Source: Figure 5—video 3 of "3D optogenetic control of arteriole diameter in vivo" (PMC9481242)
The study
The authors express the red-shifted opsin ReaChR in vascular mural cells of mice, stimulate chosen brain vessels with one- or two-photon light through a cranial window, and film vessel diameter by two-photon microscopy.

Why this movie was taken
It is an opsin-free control for direct effects of the stimulation laser. The mouse (PDGFRβ-Cre x floxed YFP) expresses only YFP in mural cells. The image is a single greyscale panel; the vessel lumen is filled with injected fluorescent dextran (Texas Red in the related control figure; not stated for this movie). Red arrows mark the two stimulated positions, each with a pair of spots opposite each other (four spots, about 280 mW in total; powers elsewhere were typically 50-200 mW per vessel). Stimulation used a laser near 1040 nm, typically in 100 ms pulses. Shutters close during stimulation, so a brief darkening is a recording artefact. The window is 258 x 258 µm. Imaging was usually 3.75 frames per second, and the paper's videos play at 4x real time; no clock is printed.

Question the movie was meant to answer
Without an opsin, does stimulation at this laser power affect the vessels, and if so how and where?

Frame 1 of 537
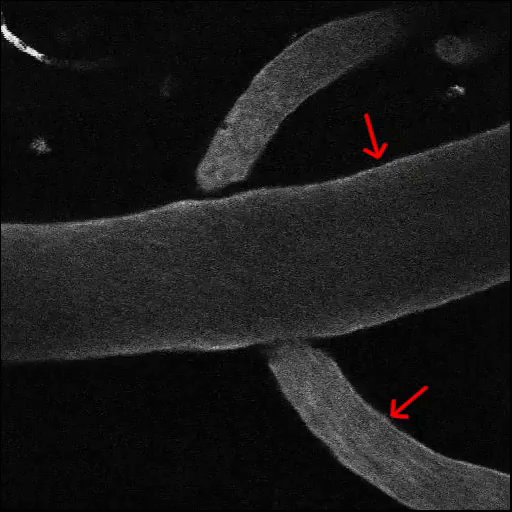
These are large vessels at or near the brain surface, with plasma labelled by dextran, so the signal outlines the open lumen. A trunk about 70 µm wide crosses the field, with a vessel roughly half as wide meeting or passing beneath its lower edge. Another segment ends optically beside the opposite wall, and could be the same smaller vessel crossing under the trunk. The frame alone does not settle which vessels are arterioles and which are venules.

In arterioles, ring-like smooth muscle cells hold a resting tone: Ca2+ entry activates myosin light chain kinase, actomyosin shortens and the lumen narrows, raising resistance to flow. Venous mural cells are sparser and usually much less contractile. Mural cells here carry YFP but no ReaChR, so light has no opsin current with which to depolarise them. Any constriction at the two arrowed sites, one on the trunk and one on the smaller vessel, would point to a direct laser effect such as heating or multiphoton absorption.

At this starting point both targets look open and intact: their edges are smooth, no local narrowing marks either site, and no dextran has visibly leaked into the tissue. Faint lengthwise streaks in the smaller vessel probably reflect streaming blood cells.

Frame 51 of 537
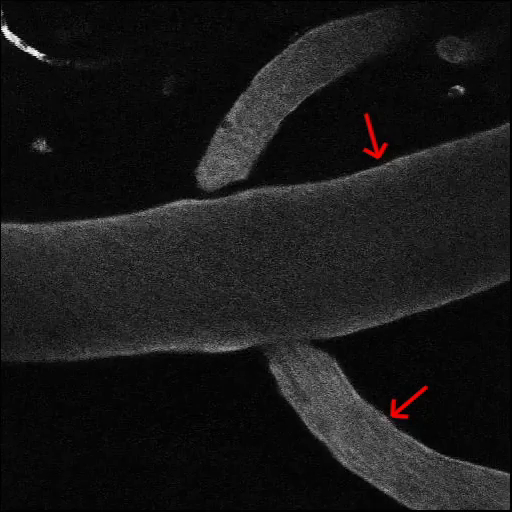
Both targeted vessels hold a steady calibre over this stretch, so their mural cells show no sign of a net change in tone. The lumen edges at the two arrowed sites stay where they were, and the slight wobble of the smaller vessel's wall is no larger than the variation between neighbouring frames. Dextran stays inside the lumen, so the walls remain intact at this resolution.

Blood probably keeps moving through the smaller vessel: its lengthwise dark streaks rearrange from frame to frame while the walls stay still, as expected when red cells, which exclude dextran, pass through the scan. This supports the earlier reading of streaming cells, though the streaks give neither direction nor speed.

No shutter darkening is visible in the frames seen, so this is probably baseline. If so, it shows that these vessels have little spontaneous diameter change over this interval, but it does not yet test whether the laser affects them.

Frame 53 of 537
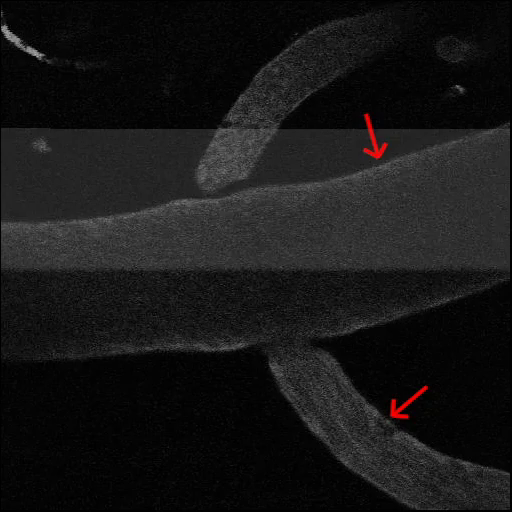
The stimulation has now reached these opsin-free vessels, and the smaller one responds at its target within a single image, about 0.27 s. A small, mottled, dextran-poor patch appears just inside its wall at the arrow, where the edge was smooth before the pulse, and it remains in the next image. The wide band and general dimming are recording effects of the pulse, so brightness differences across the trunk say nothing about the blood.

Without ReaChR, the patch points to a direct laser effect. The speed favours a physical event in the wall, such as a small vapour or gas bubble from local heating or a wall cell ballooning inward; platelets would hardly have had time to gather, and muscle contraction is normally slower. These frames cannot separate the first two. Simple dye bleaching is less likely, since flowing plasma should quickly replace bleached dextran, though averaging of scans within the image could make it seem to persist.

The opposite wall and the trunk's outline show no clear narrowing, and no dextran leak is visible.

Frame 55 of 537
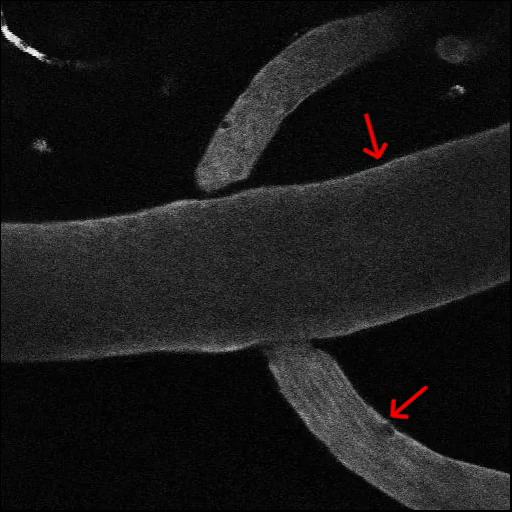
The smaller vessel keeps its local response after the pulse, and the response is now sharper: a compact, dextran-free spot about 4-5 µm across sits against the wall at the arrow. Streaks of blood cells still run beside it, so flow has probably not stopped. Flowing plasma should by now have replaced any bleached dye, which weakens the bleaching explanation further.

A body lodged in or on the injured wall fits best, either a swollen wall cell bulging inward or residual gas from local heating. A blood cell stuck to the endothelium remains possible, but a platelet aggregate would need longer to build. Ring-like smooth muscle contraction would be expected to draw in the wall over a longer stretch, and the opposite wall has not clearly moved. Yet only about 0.3 s separates this image from the pulse (each image is shown twice in the movie; 3.75 images per second assumed), too early to exclude slower constriction.

The trunk keeps its calibre and smooth edge at its own target. No dextran leaks, so any injury has not visibly breached either wall.

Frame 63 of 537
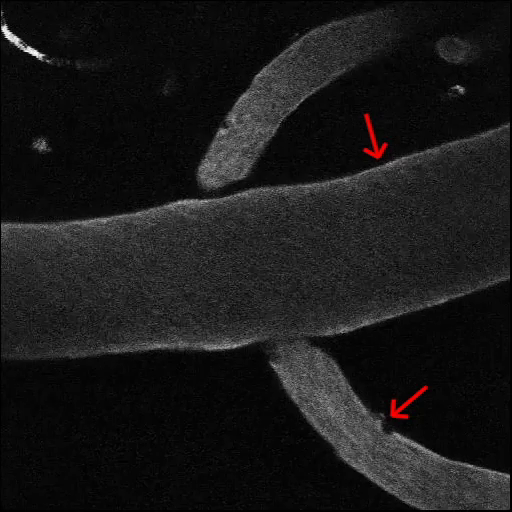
The smaller vessel is now starting to constrict, although its mural cells carry no opsin. Both walls draw inward by roughly 1.5-2.5 µm, and the lumen is 7-17% narrower on the trunk side of the target and about 8-12% narrower just beyond it. This takes about 1.5 s from the pulse, with the first narrowing visible at a little under 1 s, slow enough for smooth muscle to turn a Ca2+ rise into actomyosin shortening. A lodged cell or bubble alone cannot explain narrowing of this extent. Laser heating or membrane injury probably let Ca2+ into the muscle; in cultured bone cells, focused femtosecond light alone raises Ca2+ and makes the targeted cell contract [PMC2324012].

The dextran-free spot has become a notch open to the outside, with a faint speck of signal at its outer rim: trapped plasma, a damaged wall or very slight leakage, but no spreading extravasation.

The trunk changes by only about 1%, which suggests a weakly contractile venule, with the smaller vessel probably an arteriole.

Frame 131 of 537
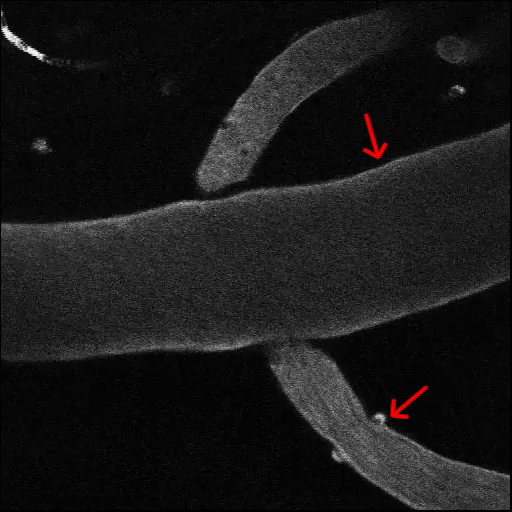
The smaller vessel passes through a peak of constriction and is already easing by frame 131, about 10 s after the pulse. The narrowing is deepest at about 5-6 s (near frame 97), when the lumen about 15 µm toward the trunk from the target has lost a third of its width. It fades with distance, to about 20% further trunkward, 15% near the trunk and 10-20% beyond the target, and by frame 131 the waist has regained about a third of the loss. This gradient fits muscle cells contracting most where the laser injured them, with a weaker signal passed along the wall or released by damaged cells.

A compact bud has formed outside the lumen at the arrow, brightening from a faint ring, and a second has appeared on the opposite wall. Their facing positions match the paired laser spots, pointing to direct wall injury. Dextran has probably entered permeabilised wall cells or a pocket within the wall, although small outpouchings or fluorescence from the injured cells are possible. Neither bud spreads, so there is no gross haemorrhage.

The earlier speck was therefore the start of this wall lesion, and the dextran-free body no longer indents the lumen. Streaks still pass through the waist, suggesting continued flow. The trunk shows no local narrowing.

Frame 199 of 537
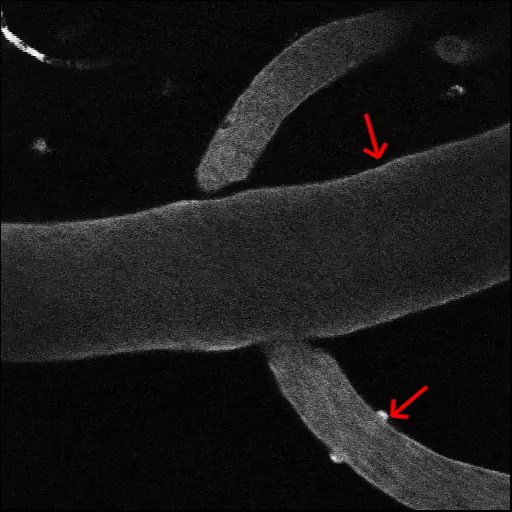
The smaller vessel is relaxing: its waist refills from about 80% of its starting width at frame 131 to 88% by frame 142 and 97% by frame 199, when both walls run almost smoothly past the target. Recovery is therefore nearly complete about 20 s after the pulse. The muscle has probably cleared the excess Ca2+, letting myosin light chain phosphatase switch contraction off while blood pressure pushes the wall outward. This argues against a long-lasting Ca2+ leak; a brief influx followed by membrane resealing fits better, since cells begin to repair membrane wounds within seconds [PMC8476590].

The wall lesions outlast the constriction. Both facing buds stay in place and become more compact, reaching more than twice the lumen's brightness, with the expanding wall now close against them. Plasma freed of red cells should brighten by less than that, so dextran concentrated in injured cells, or fluorescence created by the injury itself, is likely to contribute if the display is roughly linear. Neither bud spreads, so no gross leak develops. The trunk shows no local change at its target.

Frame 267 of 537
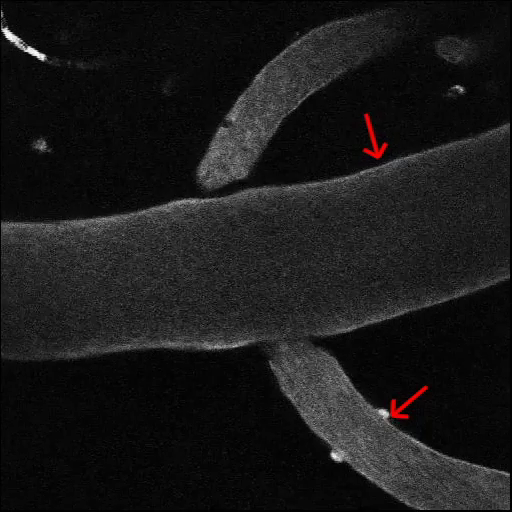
The smaller vessel has settled at its recovered calibre, with no second constriction and no rebound dilation over the last 9 s or so. Its width holds at 96-100% of the starting value along the whole stretch, so the muscle has probably returned to near its resting balance of Ca2+-driven contraction and relaxation, and the laser's effect on tone was transient. Lengthwise streaks still shift within the lumen, consistent with continued flow past the target.

The lesions behave differently. Both facing buds stay fixed to the wall, and the one opposite the arrow now looks rounder and more distinct. A stable size argues against ongoing leakage under pressure and favours material held in injured wall cells or in a small sealed pocket, though dextran, YFP and laser-induced autofluorescence cannot be told apart in this single channel. The wall can therefore regain its calibre while carrying focal damage.

The trunk still shows neither constriction nor a bud at its target, so the visible effect remains confined to the smaller vessel.

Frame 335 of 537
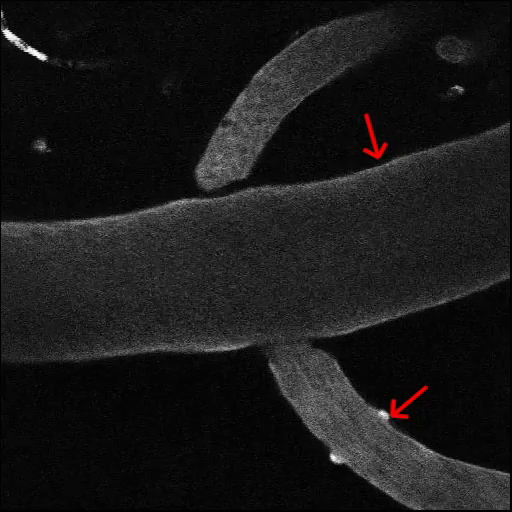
The smaller vessel keeps its recovered lumen without further change, about 38 s after the pulse. The wall opposite the arrow sits about 1 µm further out than at frame 267, but the arrow-side wall has moved inward by nearly as much, and the width at the waist stays at about 98% of its starting value. The vessel has therefore shifted slightly with the tissue rather than relaxed, and its muscle appears to be back at resting tone. No renewed constriction appears, which argues against a persistent Ca2+ leak in the muscle.

Both buds move with the wall rather than detaching or being washed away, so the material is probably lodged in or bound to the wall. They do not clearly grow or spread, and no dextran haze gathers outside, so there is still no sign of progressive leakage. Shifting lengthwise streaks remain consistent with flow past the injury. The trunk is unchanged at its target.

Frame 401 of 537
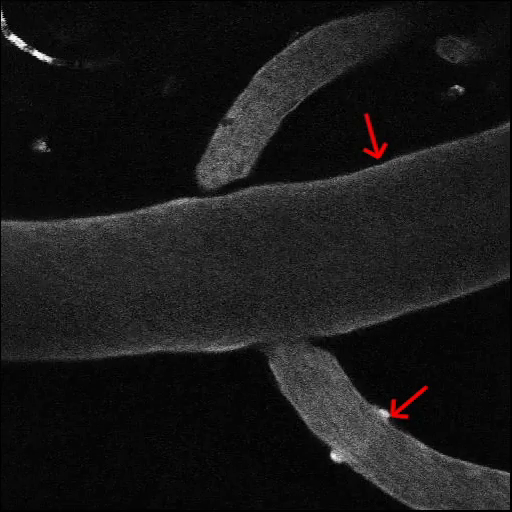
The smaller vessel keeps its recovered calibre, now roughly 46 s after the pulse, with neither a second constriction nor a progressive dilation. Its width stays within about 2% of the value before the pulse, and the small sideways shifts of its walls, shared by the trunk edge and both buds, are probably tissue motion.

The muscle has probably been back near its resting balance throughout, while the focal wall injury persists. Both buds stay compact, bright and fixed, and no dextran haze spreads outside them, which continues to favour retained material over active leakage. Blood-cell streaks still rearrange past the site, consistent with flow. The trunk remains unresponsive at its target.

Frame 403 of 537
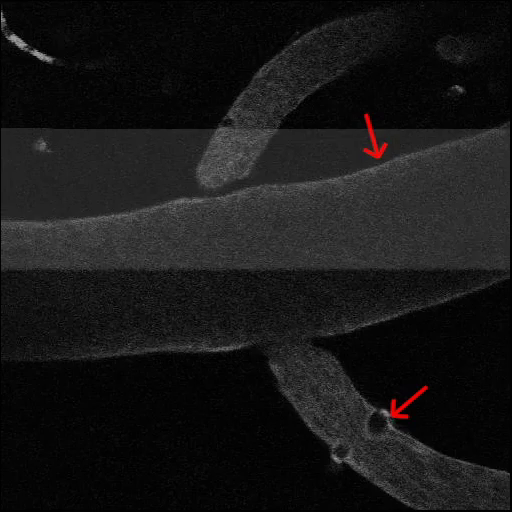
A second pulse hits the same opsin-free wall and injures it more visibly than the first. Within one image, about 0.27 s, a round, dextran-free void opens just inside each wall of the smaller vessel: about 10-12 µm wide at the arrow and roughly half that opposite. Each is edged by a brighter rim and persists in the next image.

Such rapid, paired, rounded forms suggest vapour or gas bubbles from local heating, or wall cells abruptly ballooning inward. This is far too fast for platelets to accumulate, and it resembles on a larger scale the dark spot that followed the first pulse. The material left in the buds may have absorbed light and primed this stronger response, though pulse power could also differ.

A faint haze lies just outside the opposite bud, possibly slight leakage, but it has not spread. The walls away from the voids have not yet drawn in; last time, narrowing first showed a little under 1 s after the pulse. The trunk again shows no lesion or narrowing.

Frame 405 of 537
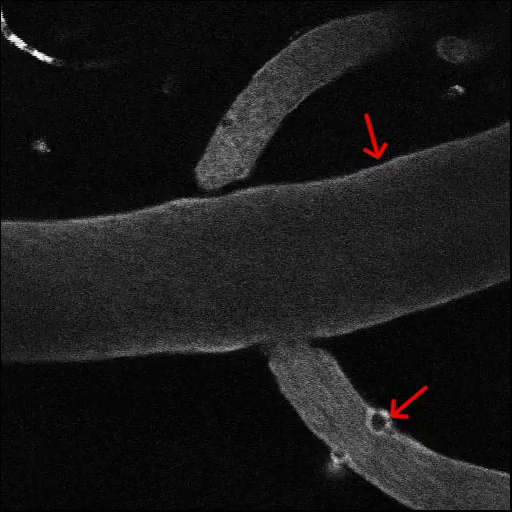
The injured wall of the smaller vessel is partly recoiling while its far side probably starts to leak. In one further image, about 0.3 s, the dextran-free voids shrink: the one at the arrow goes from about 10-12 µm to 7-9 µm across and gains a bright, nearly complete rim, and the opposite one becomes a small notch. A pure vapour bubble should have collapsed far sooner, so I would narrow my earlier suggestion to residual gas slowly dissolving or a swollen wall cell subsiding. The rim may be plasma or fluorescent wall material pushed around the void.

Outside the opposite bud, the haze now extends nearly 10 µm and fades outward, as expected if dextran is seeping through a small breach. Signal recovery after the pulse explains some of its brightening, but not the wider spread. Fluorescence from damaged cells remains possible.

The lumen has not clearly narrowed beyond the lesions, which is still early for muscle contraction. The trunk remains unchanged.

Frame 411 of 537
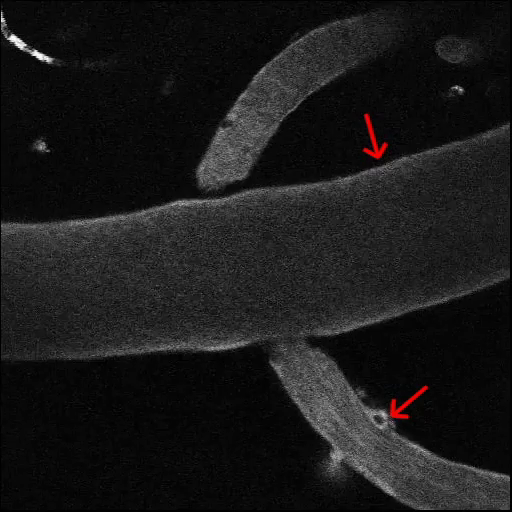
The smaller vessel is constricting again, about 1.2 s after the second pulse. Each wall draws in by roughly 1-2 µm, and the lumen is already about 10% narrower both between the trunk and the target and just beyond it, with a delay like that after the first pulse. Without an opsin, Ca2+ entry through laser-damaged muscle membranes remains the likely trigger.

The void at the arrow shrinks to about 5 µm, and its bright rim now sits outside the narrowing lumen instead of indenting it. This places the lesion within or outside the wall, and the gradual shrinkage suits dissolving gas or a subsiding swollen cell. The opposite void has filled with bright material.

The haze beyond that bud spreads to about 15 µm and becomes more diffuse, strengthening the case for dextran leaking into the perivascular space. A faint new speck just outside the arrowed wall, toward the trunk, may be a smaller leak. Streaks persist in the lumen, consistent with continuing flow, and the trunk shows no clear change.

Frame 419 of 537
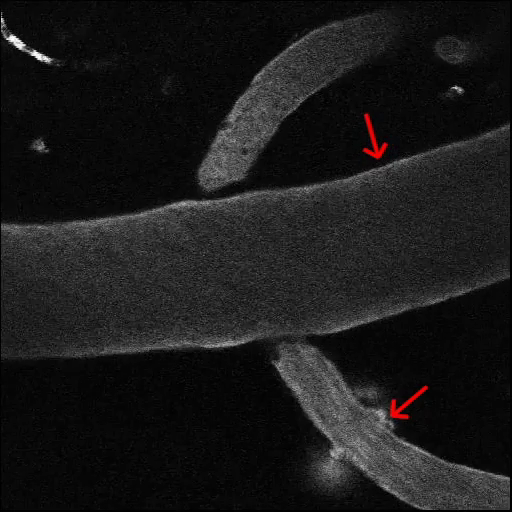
The smaller vessel's muscle contracts harder while its injured wall leaks on both sides. Over about 1 s the lumen narrows by a further 2-3 µm, to roughly 80-85% of its width before the pulse, with both walls moving inward on either side of the target. This gradual course still fits Ca2+-driven actomyosin shortening after membrane damage.

Beyond the bud opposite the arrow, the haze grows to roughly 25 µm across, and part of it now glows a little away from the wall. Plasma dextran is probably spreading through the perivascular space or adjoining tissue. The faint speck toward the trunk from the arrow has become a second cloud around a darker centre, supporting a smaller leak, perhaps flowing around a cell or other structure that excludes dye. Constriction has not visibly stopped either leak.

The void at the arrow closes, leaving bright, lumpy material, as expected if gas dissolves or plasma fills a torn pocket. Lumen streaks suggest flow continues. The trunk's outline also narrows by about 3%, evenly along its length and without a lesion at its target, so a slight shift of focus or passive tissue movement is as likely as weak wall contraction.

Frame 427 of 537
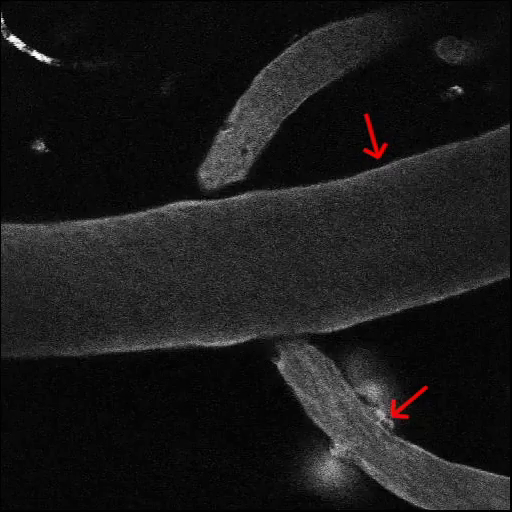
The smaller vessel keeps leaking on both sides although its muscle is strongly contracted, about 3 s after the second pulse. The cloud beyond the bud opposite the arrow is brighter and about 30 µm across. The fainter leak beside the arrow has grown faster, from a small patch to a comparable halo with a bright core and a dimmer lobe toward the trunk. Its dark centre has filled, so the dye-excluding cell I suggested at frame 419 is less likely than a pocket or tissue gap gradually taking up dextran. Pressure in the lumen probably keeps driving plasma out through the breaches, from where it spreads by flow and diffusion.

The muscle stays contracted, holding the lumen about 20% narrow along most of the visible stretch, so this constriction is broader than the first but less deep at its waist. A dark band now separates the lumen from the arrow-side material, as expected if contracting wall has pulled inward and away from it. Shifting streaks suggest blood still flows. The trunk shows neither leakage nor local narrowing at its target; its even, slight reduction in width, now about 4%, persists.

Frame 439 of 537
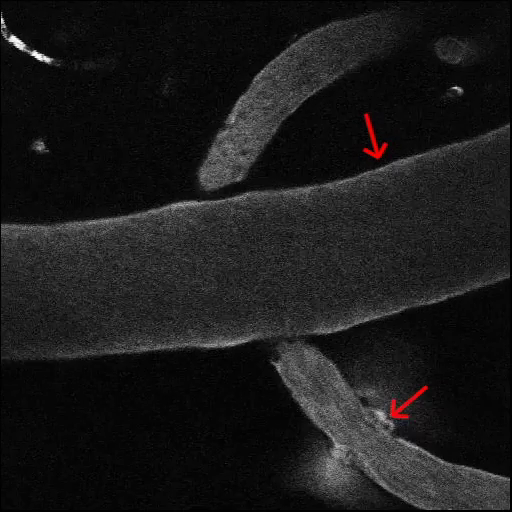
The two leaks from the smaller vessel now diverge: the one beside the arrow slows and spreads out, while the opposite one keeps growing. Over about 1.6 s the arrow-side cloud loses its bright core step by step and widens into a broad haze reaching further into the tissue gap. Its summed brightness near the wall stays about level, so fresh supply through that breach has probably fallen while dextran already outside disperses. Muscle contraction may be squeezing the tear, perhaps with early platelet plugging, though leakage out of the focal plane could also contribute.

Beyond the opposite bud, dextran keeps spreading to roughly 40 µm while staying bright next to the wall, so plasma is probably still escaping there. A small dark gap begins to separate this bud from the lumen, suggesting that the contracting wall is pulling away from it, as on the arrow side.

The waist stays narrow, at about 80% of its width before the pulse, while the stretch nearest the trunk starts to widen slightly. Blood-cell streaks still shift through the waist. The trunk remains unlesioned at its target, with its even narrowing at its greatest, about 4-5%.

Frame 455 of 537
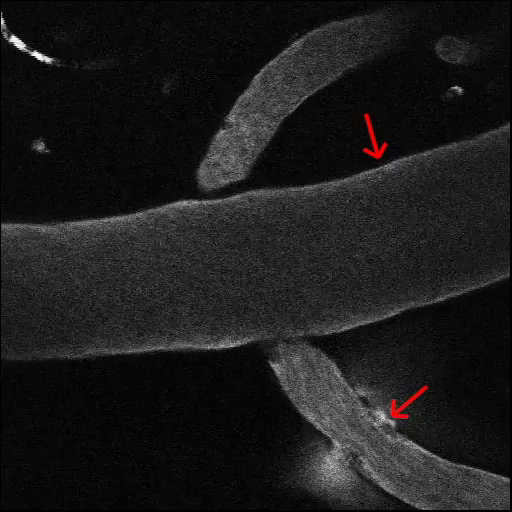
The smaller vessel remains constricted at its waist about 7 s after the second pulse, while the leak opposite the arrow slows without stopping. Its cloud widens only to about 42 µm, but it brightens, so its total signal still rises by roughly a quarter. It remains joined to the lumen by a bright neck on the trunk side of the bud, so plasma is probably still seeping out there.

Downstream of that neck, the small dark gap lengthens into a continuous band between lumen and cloud. Contracted or swollen wall, or a forming platelet layer, could exclude dextran here; the frames cannot tell which. The arrow-side haze stays broad without regaining its bright core and reaches further from the wall, which suggests reduced supply through that breach and continued dispersal.

Toward the trunk, the smaller vessel has begun to relax, regaining about 90% of its earlier width, while the waist stays near 80%. Streaks still pass through the waist. The trunk shows no lesion, and its slight overall narrowing is starting to reverse.

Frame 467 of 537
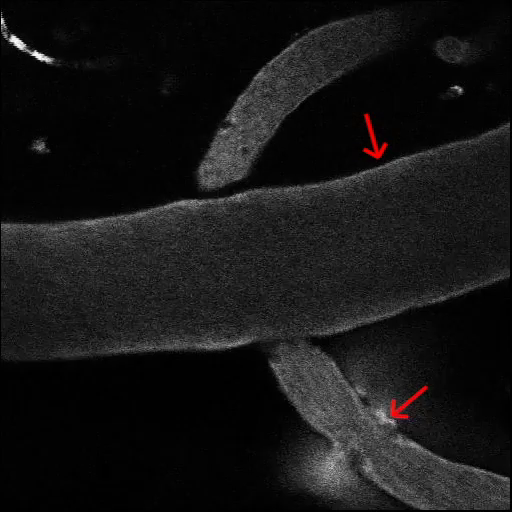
The smaller vessel stays constricted about 9 s after the second pulse, and the remaining contraction is increasingly concentrated at the injured waist. There the dye-free band beside the bud opposite the arrow shortens into a thicker, more rounded notch indenting the lumen. Swollen or contracted wall cells, or platelets collecting on the damaged endothelium, could each exclude dextran this way. Platelets are plausible on this timescale, unlike for the instant voids.

The cloud beyond this bud stays bright and reaches about 45 µm, and its total signal rises by about a fifth, so plasma is still escaping through the neck. The arrow-side haze, which looks fainter only because the image background becomes darker here, has gained relative to the lumen, especially close to the wall. That breach is therefore not sealed and may be leaking again.

Toward the trunk, the smaller vessel continues to relax, to about 94% of its earlier width, while the waist remains near 82%. The trunk itself remains intact, and its slight overall narrowing is easing.

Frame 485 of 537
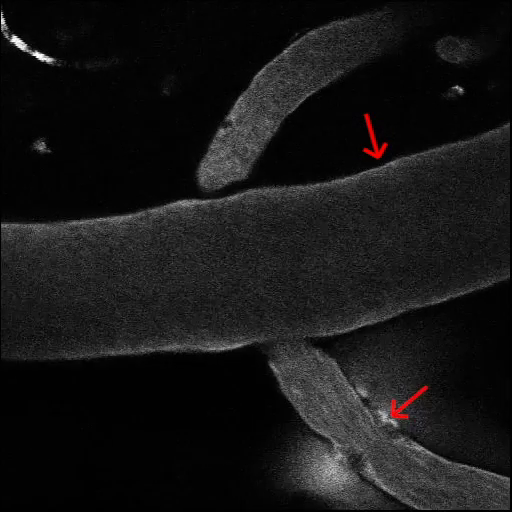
The smaller vessel leaks more from both breaches, even as a plug may be forming at one of them, about 11 s after the second pulse. On the arrow side the haze near the wall brightens by roughly 40-50% relative to the lumen, a second surge, so that tear has probably given way again or been fed by widening of the vessel upstream. The opposite cloud gains about as much in total signal and reaches about 48 µm.

The notch opposite the arrow has become a darker, rounded, dextran-free body about 6-7 µm across, which stays at the wall as streaks shift past it. Platelets or packed red cells collecting on damaged endothelium would hold position like this, and a swollen wall cell would too; without a platelet marker, the plug is a guess. The bright neck beside it still joins lumen to cloud, so it does not close the breach. In other laser-ruptured cortical arterioles, plasma escaped for about 25 times longer than red cells, which those authors explain by a clot that is porous at first [PMC3197572].

The waist stays near 84% of its earlier width while the stretch by the trunk is almost recovered. The trunk keeps no lesion and is partly back to its earlier width.

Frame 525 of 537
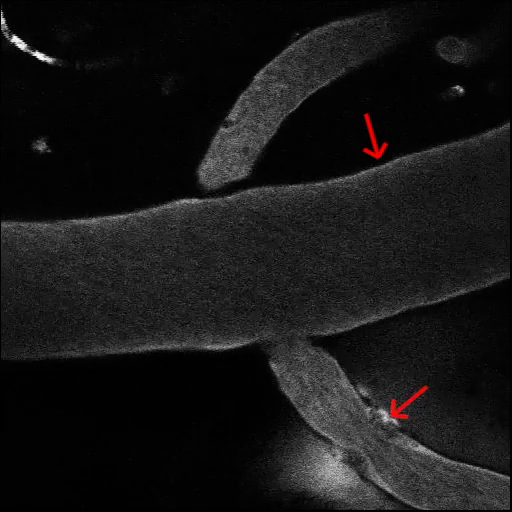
The smaller vessel's leaks slow again about 16 s after the second pulse, but neither breach is shown to be closed. Opposite the arrow, the dextran-free body stays anchored and enlarges along the wall into a broader, mottled patch, yet the neck beside it stays bright. The cloud there still widens to about 50 µm and gains roughly 14% in total signal over about 5 s, less than before, as expected if a porous plug is building. Platelets gathering over damaged endothelium would grow this way more readily than a swollen cell, though without a platelet marker this remains a guess.

On the arrow side, the haze next to the wall falls by about a third from its surge while dextran further out in the tissue gap holds or rises. Supply has therefore probably dropped and earlier dextran is dispersing, but the haze stays well above background.

The muscle keeps a waist at about 86% of its earlier width, while the lumen near the trunk is within a few per cent of full recovery. At a similar time after the first pulse the waist had reached about 93%, so recovery is slower this time. Streaks still shift past the injury. The trunk shows neither local narrowing nor leakage at its target.

